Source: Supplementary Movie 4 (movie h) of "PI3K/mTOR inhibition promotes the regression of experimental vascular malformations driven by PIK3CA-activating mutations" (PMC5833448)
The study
The authors express activating PIK3CA mutations, of the kind found in human vascular malformations, in mouse endothelium and in cultured primary human umbilical vein endothelial cells (HUVEC), and test what drugs against the PI3K/mTOR pathway do to them.

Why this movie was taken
It is one of four matching time-lapses (empty vector, wild-type PIK3CA, E545K, H1047R). Here HUVEC carrying PIK3CA-H1047R by retroviral infection are stimulated with VEGF-A. Two fields are shown side by side: according to the legend, left without and right with BEZ235, a dual PI3K/mTOR inhibitor. The panels themselves carry no treatment label, so the sides rest on the legend alone. The images are greyscale transmitted light, apparently phase contrast, with no fluorescent marker. The drug dose and the time it was added are not stated for the movie. The printed clock runs from 0.00 to 59.75 h over 240 frames, about 15 min apart. Scale bars 200 µm.

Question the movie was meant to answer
How do the number, size, shape and fate of these cells change over about 60 h, and do they differ between the two conditions?

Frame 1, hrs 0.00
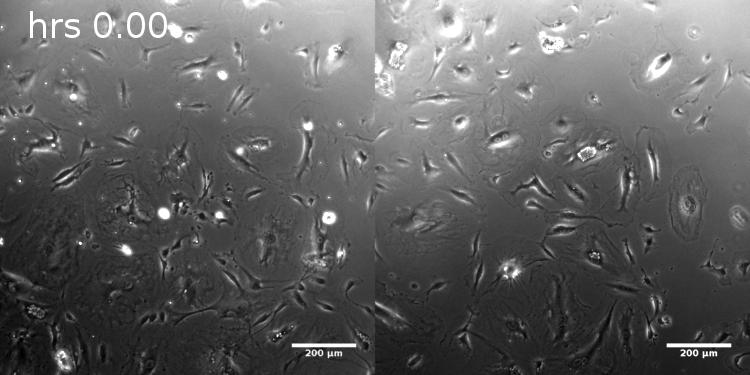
These are human endothelial cells from umbilical vein, which in culture normally spread, divide and join into a flat cobblestone monolayer, then slow down as contacts form. VEGF-A acts through VEGFR2 to activate PI3K, whose p110α subunit makes PIP3 at the plasma membrane; PIP3 recruits AKT, which promotes survival and feeds mTORC1-driven growth. In other work, H1047R, in the kinase domain, strengthens p110α's membrane binding and raises PIP3 output, so the pathway runs high even with little stimulus. BEZ235 blocks both PI3K and mTOR, so the comparison asks which behaviours of the mutant cells need that signalling.

At the start both populations are sparse and uneven, with no monolayer. Small spindle or branched cells, some trailing long thin processes, lie among very large, thin cells spread over 100 µm or more, several with granular or vacuolated centres. Such flattening could reflect strong spreading, stress after infection, or senescence. Rounded, refractile cells, conspicuous in the untreated field, may be dividing, dying or loosely attached; one frame cannot say which. Ragged, fragmented cells suggest that some are already unhealthy. Large flat cells occur in both fields, so their presence cannot yet be credited to the drug.

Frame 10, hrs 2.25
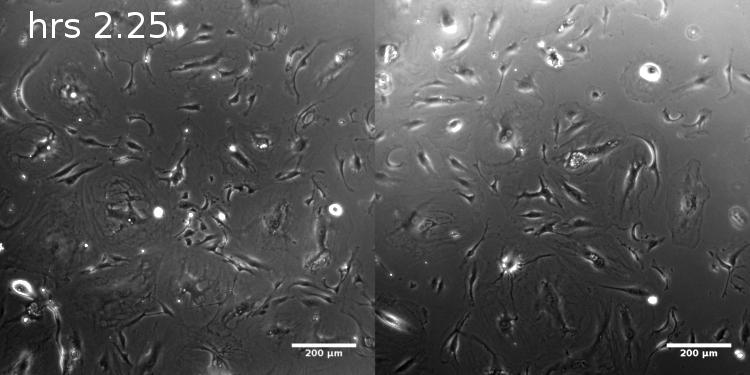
The small cells are migrating and dividing in both fields, while the very large flat cells barely move. In the untreated field, two cells near the central cluster round up by 0.75 h. One is replaced by two adjacent dark bodies at 1.25 h; the other elongates at 1.25 h and gives way to two neighbouring small cells at 1.50 h. Brief rounding, elongation and then paired bodies are good evidence of mitosis. The BEZ235 field shows similar short roundings followed by small cells nearby, so any drug effect has not stopped division; cells already past G1 could still finish it.

This partly settles the earlier ambiguity: three spheres in the untreated field stay round throughout, so they are more likely dying, loosely attached or arrested. In the treated field, a body atop a broad thin cell also rounds and stays so for over an hour.

Spindle cells bow, stretch and part from neighbours, probably through actomyosin-driven protrusion and tail retraction. No clear difference between conditions has emerged.

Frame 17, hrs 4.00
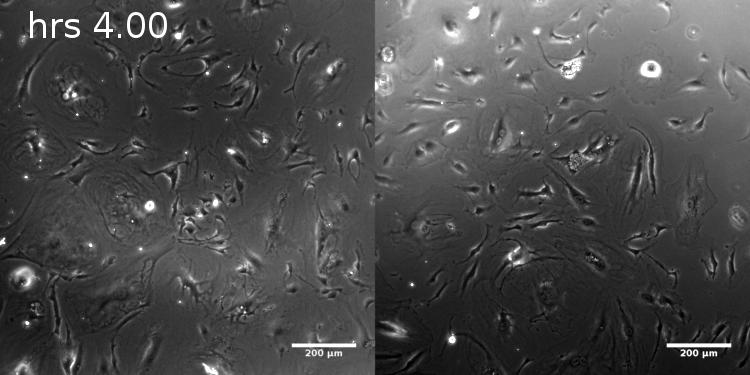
Division continues under BEZ235. One treated cell is spherical at 3.00 h, elongated at 3.50 h and replaced by two small adjacent cells by 3.75 h, which is good evidence of mitosis. The sphere at the tip of a spindle cell also gives way to small spread cells, and another cell has newly rounded. Such divisions could be cells committed before the inhibitor acted, or show that inhibition is incomplete.

In the untreated field, a large sphere loses its roundness at 2.50 h and by 2.75 h leaves a thin, dim body, probably by re-spreading onto the substrate. Prolonged rounding is therefore weaker evidence of dying than I suggested. The sphere beside the large flat cell stays round.

Spindle cells glide along the borders of the flat cells and gather into bundles, probably guided by contact. In the treated field, a coarsely granular, refractile cell looks unhealthy, but death is unproven. The two conditions have not clearly diverged.

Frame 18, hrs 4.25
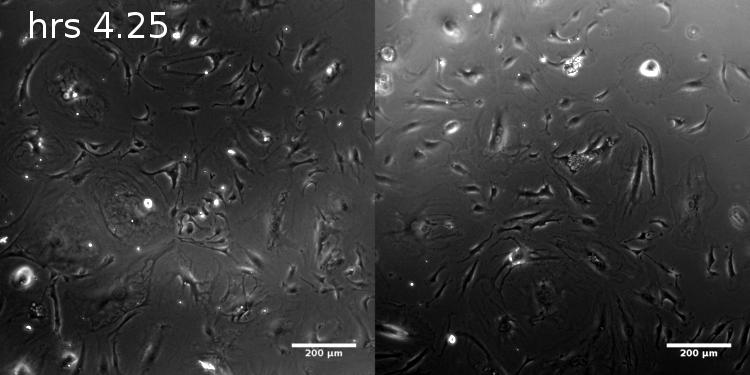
The small cells keep remodelling their shape and position, with no new sign that the conditions are diverging. The fastest change is in the BEZ235 field: the long curved process running to the coarsely granular cell is shortening, and the bright bead at its far end travels about 95 µm in 15 min, halving its distance from that cell to about 70 µm. That suggests adhesion at the tip gave way and stored tension or actomyosin contraction is pulling it in. It could instead be a separate spindle cell rounding up against the granular one. The granular cell itself stays attached, so its death remains unproven.

Nearby, two small treated cells that were nearly touching have moved apart, compatible with ordinary migration or sister separation; their origin is not shown here. A broad treated cell contains two round bodies, possibly two nuclei, though vacuoles are not excluded.

In the untreated field, the sphere beside the large flat cell stays round, while small cells in the central cluster rearrange their processes.

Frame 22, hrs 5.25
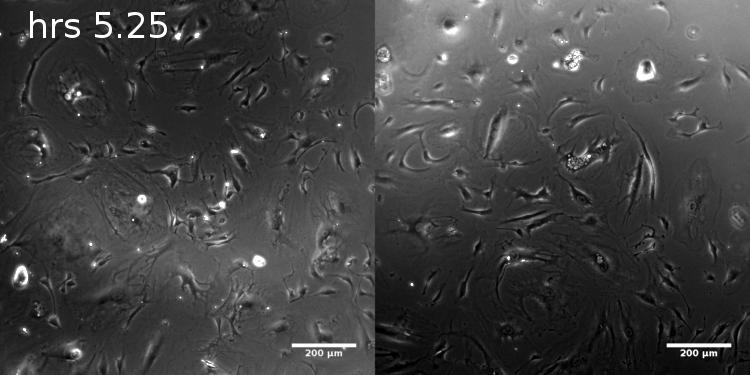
Both populations are still cycling, and the BEZ235 field gives the clearest division so far. The newly rounded cell near its lower edge is a sphere at 4.25 h and slightly larger at 4.50 h, divides into two unequal-looking bodies by 4.75 h, and lies as two parallel, spread daughters by 5.00 h. Another treated cell rounds up near the top by 5.25 h, its fate still open.

In the untreated field, a spindle cell below the central cluster keeps its elongated shape until 5.00 h, then becomes a bright sphere within 15 min. Such abrupt rounding probably reflects adhesion release and cortical actomyosin tension at mitotic entry, but sudden contraction before death would look similar. The sphere beside the large flat cell has now stayed round for over five hours, far too long for ordinary mitosis.

Small treated cells on the far right now touch through thin processes, enclosing a loop. The coarsely granular cell remains attached, and the conditions still do not clearly differ.

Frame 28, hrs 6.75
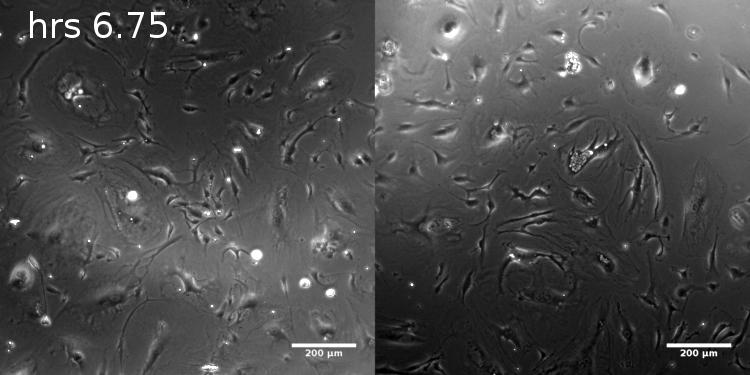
The untreated cells are still entering and completing mitosis. At the right edge one cell is a sphere by 5.75 h, elongates at 6.50 h and is replaced by two small adjacent bodies at 6.75 h, consistent with cytokinesis after about 45 min of rounding. Lower down, two neighbouring cells round up one after the other, at 6.50 and 6.75 h. They may be sisters in near-synchrony, but their lineage is not shown.

The sphere below the central cluster has now stayed round for 1.5 h, twice as long as the cell that divided, so slow mitosis, arrest or dying are all possible.

Under BEZ235, the cell that rounded near the top loses its sphere by 5.75 h, probably by dividing; another rounds by 6.00 h and is still round. The thin-process contact between the small treated cells opens by 6.25 h, so it was transient. A raised, refractile large cell flattens in each field, probably by re-spreading. Division therefore does not yet separate the conditions.

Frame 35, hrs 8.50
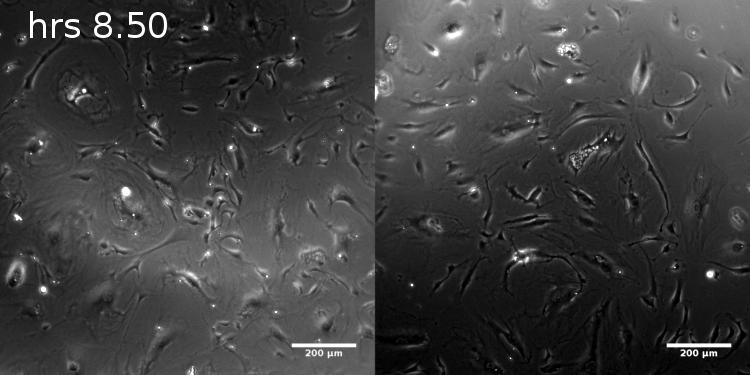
The untreated cells that had rounded up are now leaving mitosis, and so is a treated one. The sphere below the central cluster elongates at 7.25 h and is replaced by two small adjacent bodies at 7.50 h. That favours a slow division of about two hours over the arrest or death I had left open. Of its two rounded neighbours, one shows two dark centres at 7.00 h and has lost its sphere by 7.25 h; the other is replaced by two small cells at 7.75 h. Both therefore probably divided.

Under BEZ235, the rounded cell near the top flattens from 7.00 to 7.25 h, and thin, curved spread cells then occupy the area. Another treated cell is spherical by 8.25 h, so entry into rounding continues. A small treated cell crawls away from the bright granular cell, trailing a long tail that is no longer connected by 8.25 h; adhesion to that cell does not immobilise it.

The untreated sphere beside the large flat cell persists beyond eight hours. The conditions have still not separated.

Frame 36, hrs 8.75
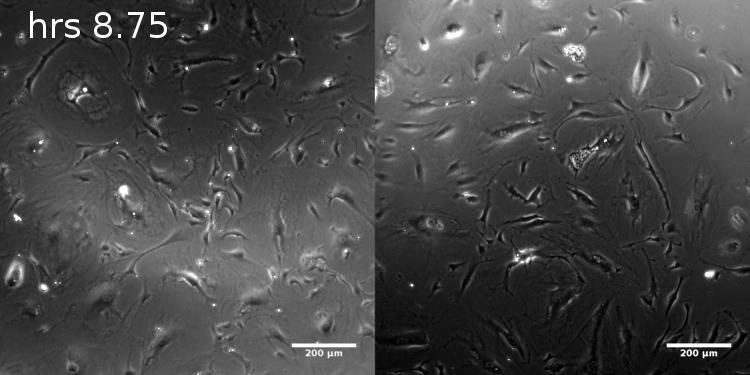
The small cells in both fields keep migrating by extending and retracting processes. Under BEZ235, a compact cell has pulled in its trailing tail within 15 min, while a neighbouring spindle cell keeps a long, bent process that has thinned where it leaves the body. The first fits release of rear adhesions followed by contraction; the second may be a tail under tension that has not yet detached.

Another treated cell, raised and refractile at 8.50 h, is now lower and longer beside a small dark body. That suggests re-spreading, perhaps after division, but no furrow is visible. The treated sphere at the far right has become slightly elongated, compatible with early anaphase or flattening.

In the untreated field, the long-lived sphere beside the large flat cell has become uneven and lobed for the first time. Delayed division, re-spreading or blebbing before death could each explain this, so its fate stays open. The two conditions still do not differ clearly.

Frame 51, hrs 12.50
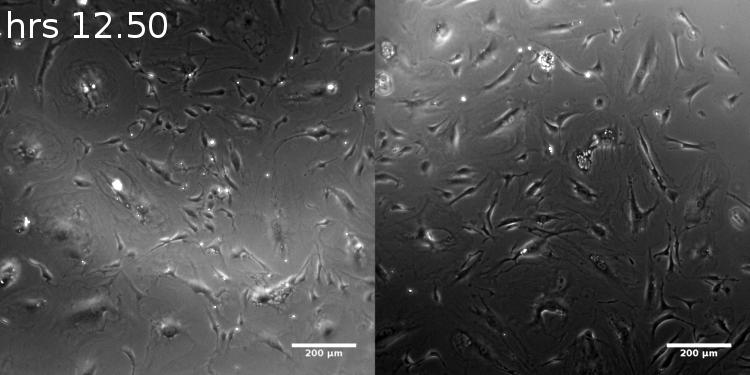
Cells in both fields are still rounding briefly and returning to the substrate, so BEZ235 has not abolished division-like behaviour. An untreated cell between the large flat cells is spherical at 9.50 h and replaced by small, low cells at 10.00 h, probably daughters, though neighbours mix in too quickly to prove parentage. Under BEZ235, a sphere present at 10.50 h is gone by 11.25 h, and the slightly elongated far-right cell has lost its sphere by 9.50 h. Mitosis is likely for both, but re-spreading remains possible.

The untreated long-lived sphere is compact again and persists past 12 h, so its lobing did not lead to division or visible disintegration.

Large cells are changing more slowly. One untreated cell gathers into an elongated, coarsely granular mass, suggesting contraction and vacuolation; the treated granular cell now has two granular masses joined by an arc. Both look stressed, but remain attached, so neither death nor a drug-specific effect is shown.

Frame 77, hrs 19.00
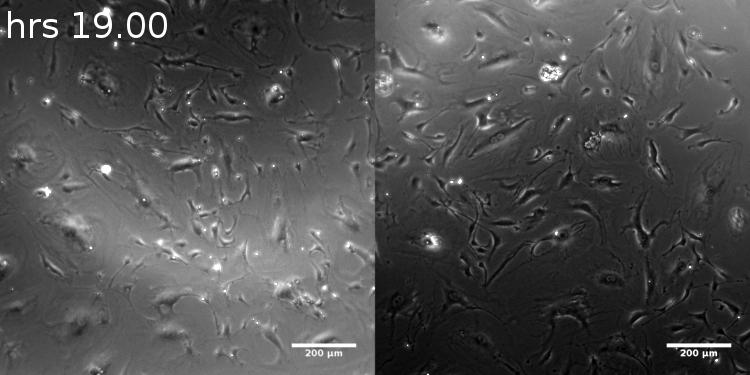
The giant cells change slowly, while small cells keep migrating around them. In the untreated field, the huge disc-shaped cell, about 300 µm across, keeps its circular margin through 19 h: the edge grows faint, but small cells still line it and bend around it. Only its granular centre rearranges, so the cell remains spread and attached, more like a senescent or polyploid cell than a dying one. The untreated granular mass breaks into smaller patches by 19 h, consistent with degeneration, but without clear detachment. Another untreated cell crawls over 100 µm while shortening into a compact granular body. The long-lived sphere persists.

Under BEZ235, one stressed cell has fewer granular masses beside a broad, spread lamella, weakening the case that it was dying. A curved, refractile large cell flattens and extends ragged arms, whereas another broad cell gathers its centre into a bright, raised mass between 17 and 19 h. The separate bright granular cell near the top stays compact and attached.

A small treated bright body at 18 h becomes two bright points within 15 min, but neither flattens by 19 h, so fragmentation fits as well as division. These few large cells do not establish a drug effect.

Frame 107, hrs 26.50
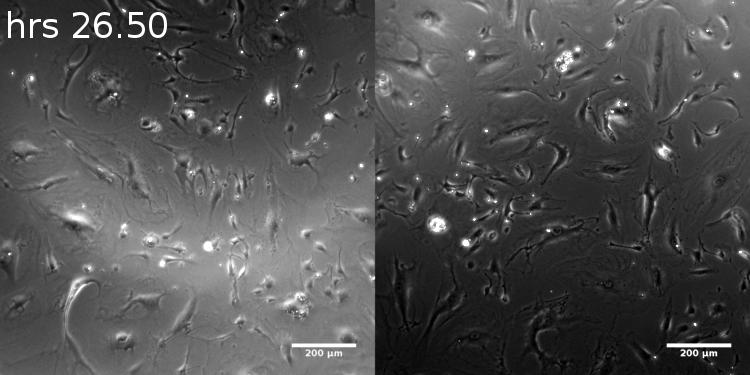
Several large cells in the BEZ235 field are contracting and losing spread area, while small cells in both fields stay motile. One treated refractile cell stretches into a bipolar shape by 22.75 h, gathers in by 25.25 h and is a bright, granular-edged sphere by 26.50 h. At roughly 60 µm across, it could be an unusually large, perhaps polyploid, cell entering mitosis, or one contracting before death. Another treated cell stays raised and refractile for several hours, too long for ordinary mitosis.

I called one treated granular cell's recovery too early: its granules re-form an arc at 21.50 h and it is strongly refractile again by 24 h. A broad treated cell keeps two paired round bodies, probably nuclei, through repeated shape changes, compatible with failed cytokinesis.

The untreated long-lived sphere ends after more than 22 h, and the cell is probably alive: it shrinks from 22.25 h, and by 22.75-23.00 h a low, elongated, granular cell lies in its place, most simply by re-spreading. Rounding far longer than mitosis is therefore not proof of death here. Another untreated body stays bright from 21.00 to 24.25 h, and granular cells also persist without drug, so stress is not specific to BEZ235.

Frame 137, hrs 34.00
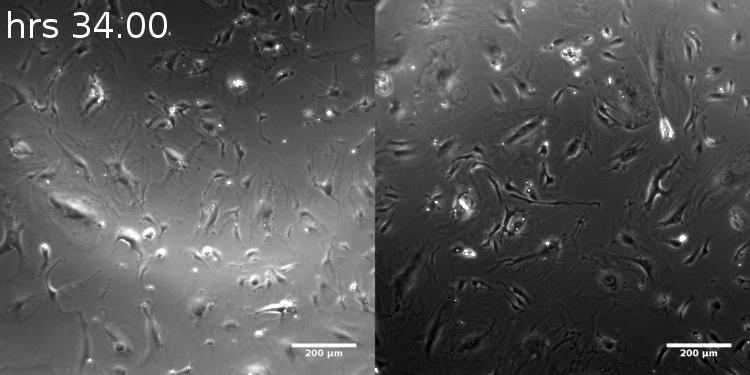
One giant stressed-looking cell under BEZ235 re-spreads rather than dying, so contraction is at least partly reversible. The roughly 60 µm sphere elongates by 27.75 h and becomes one ragged, granular cell by 29-30 h, with no clear pair of daughters. That weakens the death reading and fits reversible contraction or an aborted mitosis; nuclei would have to be seen to decide. Its centre is still bright at 34 h. The other raised cell bends into a crescent by 31.75 h and is drawn out as a teardrop along a spindle neighbour by 34 h, but stays refractile. The arc-shaped granular cell gives way to a broad, thin body. The compact granular cell near the top stays raised, and a smaller treated sphere beside a dark cell stays bright from 26.50 to 34 h.

Division continues under drug: a sphere at 27.75-28.25 h is replaced at 28.50 h by two small adjacent cells, and spheres at 30.25 and 32.75 h also soon disappear. One small treated cell draws out a process over 200 µm long.

Without drug, the long curved cell parts between 27.25 and 27.50 h; one end gathers into a short, flat body, through adhesion release or because two overlapping cells separate. The giant disc keeps its rounded margin. Neither field approaches a monolayer.

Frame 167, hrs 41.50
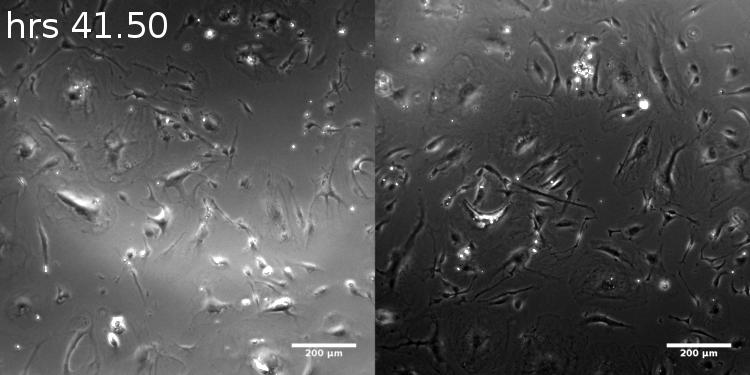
Under BEZ235, the raised teardrop cell now rounds up completely: it loses its tapered shape by 36.50 h, is a compact sphere by 37.50 h and remains round at 41.50 h beside its still-flat spindle neighbour. Four hours of rounding is long for mitosis and favours arrest, loss of adhesion or early death, though no fragmentation is clear.

The giant treated cell that had rounded into a 60 µm sphere and re-spread now gathers its bright inclusions into a band at 37.50 h and a crescent by 40.25 h. Contraction, or a small cell pressed into its concave side, probably displaces vacuoles or other contents; it stays attached. The earlier arc-bearing cell, a separate one, remains broad and thin. The compact granular cell near the top briefly stretches, then clusters again.

Small treated cells gather along the persistent long process, by migration, division or both, and a separate sphere seen at 36.50 and 37.75 h is gone by 39.00 h, possibly after division.

Without drug, a sphere present from 36.75 to 37.50 h is replaced at 37.75 h by two dark bodies that separate by 38.00 h, a likely division, so this field has not stopped cycling. Refractile granular bodies also appear there by 36.50 h and persist; both fields remain subconfluent.

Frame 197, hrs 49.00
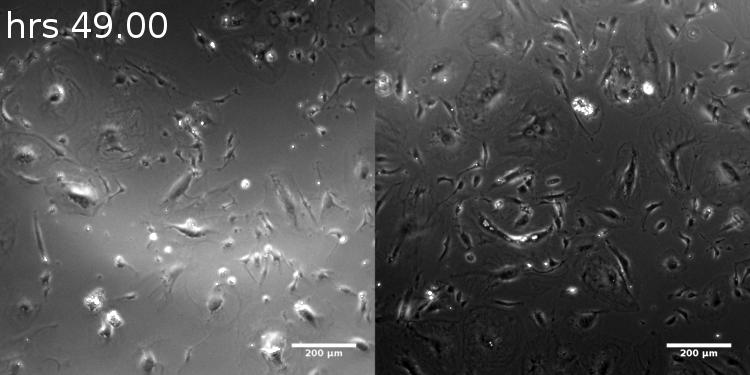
Without drug, several cells now round up and fail to return quickly to the substrate. One sphere appears by 42.75 h and persists at 49.00 h, too long for ordinary mitosis. Another cell is a bright sphere by 46.50 h and a rough granular body from 47.75 h, probably blebbing, though lysis is not shown. More small refractile bodies now lie in the lower half.

The most abrupt injury, however, is under BEZ235. The broad, thin cell that once carried the arc of granules sharpens into an angular outline by 43.00 h, and within 15 min fills with round, dark vesicles that enlarge until about 43.75 h; it remains as a rough, attached patch at 49.00 h. Such speed suggests blebbing or acute vacuolation, perhaps before death. The former teardrop cell, at its edge, has now been a sphere for nearly 12 h.

A treated sphere at 42.75 h is gone by 44.00 h, so division probably continues. The compact granular cell gathers by 46.50 h into an oval about 100 µm from its earlier position, suggesting weakened adhesion. The crescent stretches to roughly 250 µm, its inclusions strung along a thin arc around small cells. The long process beside it shortens and gives way to aligned spindle cells.

Prolonged rounding and stress thus occur in both fields.

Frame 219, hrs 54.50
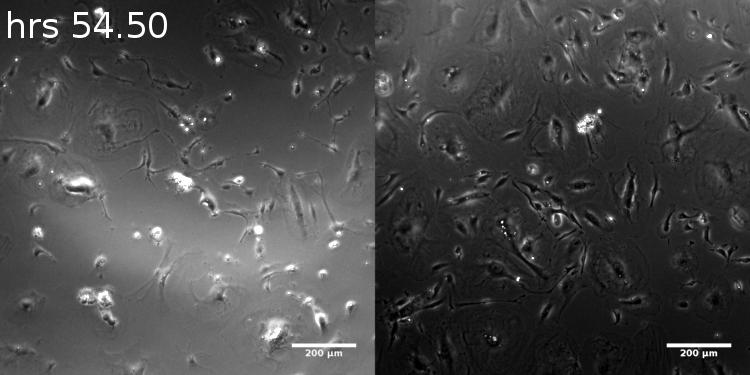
The clearest collapse without drug comes now: a broad, flat cell below the central cluster snaps between 49.25 and 49.50 h into a bright, raised mass, develops a bubbly margin by 50.00 h, and has not re-spread by 54.50 h. So fast a contraction probably reflects sudden adhesion loss under tension, with blebbing before death, although lysis is not shown. Nearby, a raised cell draws out a long curved tail by 50.00 h, flattens by 51.75 h, then arches and crawls toward the collapsed cell, so a refractile cell can still be viable.

Under BEZ235, the former teardrop cell, round for about 14 h, ends: its sphere dims to a ring with a dark centre at 51.75 h and is gone by 52.25 h. No daughters and no clearly spread cell are seen in its place, so rupture or detachment is likelier than late division, though very thin re-spreading is possible. The crescent straightens and dims by 52.75 h, its inclusions becoming a row of beads, probably as the cell flattens or is reshaped by neighbours. The compact granular cell stays raised.

Persistent refractile bodies are now commoner without drug, while most treated cells lie flat. This is the first hint of divergence, but uneven illumination and single fields limit it.

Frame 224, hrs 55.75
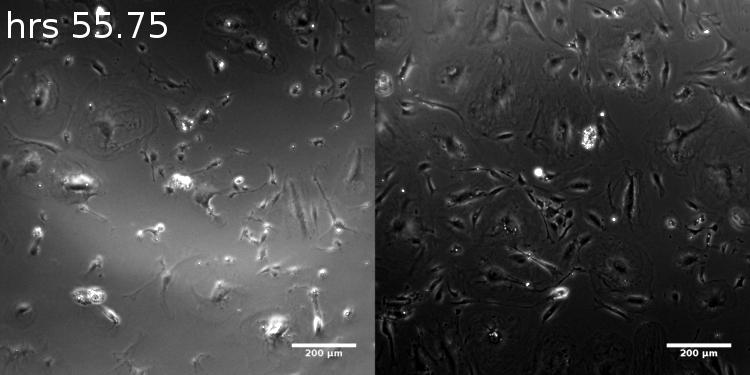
Cells under BEZ235 are still dividing late in the movie. In the central bundle, one cell becomes a bright-rimmed sphere by 54.75 h, a compact bright body at 55.00 h, and is replaced at 55.25 h by small dark cells that spread into an angular cluster by 55.50 h. No furrow is resolved, but the order fits mitosis. If the drug was present from the start, cells committed beforehand can hardly explain a division this late, so inhibition is probably incomplete or not fully cytostatic. Just above, a dim, rounded cell elongates by 55.50 h, then is a bright sphere at 55.75 h; another rounds near the long process below. Their fates are open.

The compact granular treated cell draws into a smoother oval and its lower processes disappear, suggesting further adhesion loss.

Without drug, a sphere far to the right of the central cluster is replaced at 55.00 h by two dark bodies with a bright line between them, which also fits division. Another, nearer the cluster, breaks into an irregular group by 55.00 h, briefly ring-like at 55.50 h; division or blebbing could explain it. Untreated cells have therefore probably not stopped dividing. The large granular bodies persist without re-spreading.

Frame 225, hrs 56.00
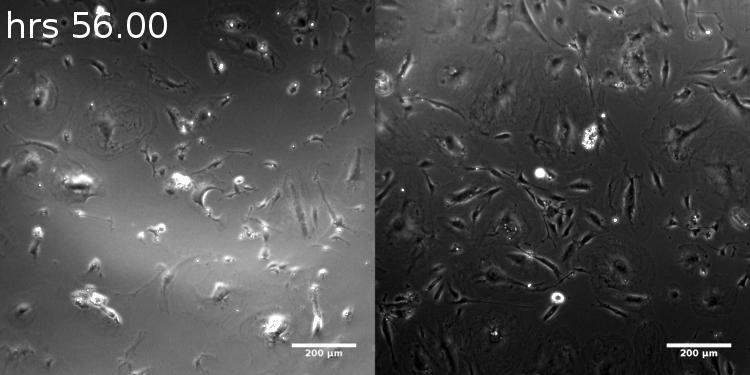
In the untreated field, a cell beside the bright granular mass in the central cluster pulls its free edge into a sharp, bright crescent with an arm at each end. A concave edge hung between two attachment points suggests actomyosin tension drawing in an unsupported margin, so the cell is probably contracting while still anchored; tail retraction during migration would look similar. Nearby, the arched link between two small refractile bodies is no longer visible, and they now appear separate. Lower down, the paired granular bodies lose their smooth outline, become lumpy and touch their elongated neighbour. Blebbing or mechanical deformation could explain this, and lysis is not shown.

Under BEZ235, the cell rounding near the long process goes from an elongated, raised body to a compact sphere within 15 min, while the sphere above it stays round. Both fit mitotic rounding, but neither has divided. A third treated cell, on the right, loses its rounded rim and lies as a small dark body, probably re-spreading.

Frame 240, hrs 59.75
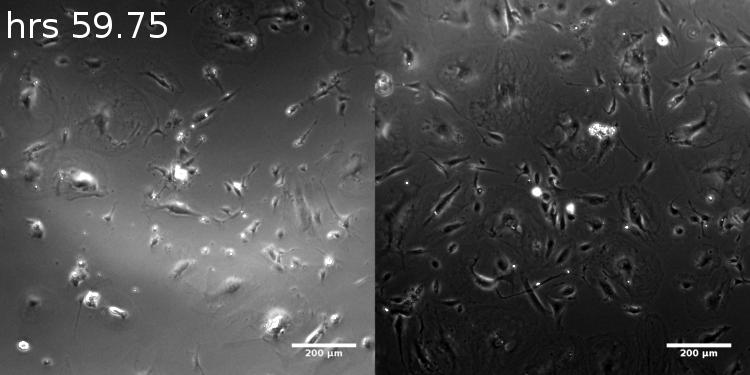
Mutant cells under BEZ235 are still dividing as the movie ends. The upper of the two spheres left open is gone by 56.50 h, with small dark cells in its place. The one near the long process becomes lobed at 57.25 h and gives way to small spread cells by 58.00 h, fitting cytokinesis, though blebbing would also look lobed. A third rounds by 57.25 h beside the bundle and remains round 2.5 h later, slow for mitosis; two more spheres appear by 59.75 h. The compact granular cell swings and lengthens but does not re-spread.

Without drug, the lumpy granular group separates into discrete refractile bodies, so it was probably several rounded cells rather than one disintegrating. Near the cluster, a long flat cell lies where the crescent was, suggesting remodelling rather than terminal contraction.

At the end, neither field is confluent, but they now differ. From similar starts, near 60 spread cell bodies each, about 70 remain under BEZ235 and about 50 without it, where refractile material covers nearly twice the area. The counts are approximate because halos and overlap hide cells, and one field per condition cannot establish a drug effect.

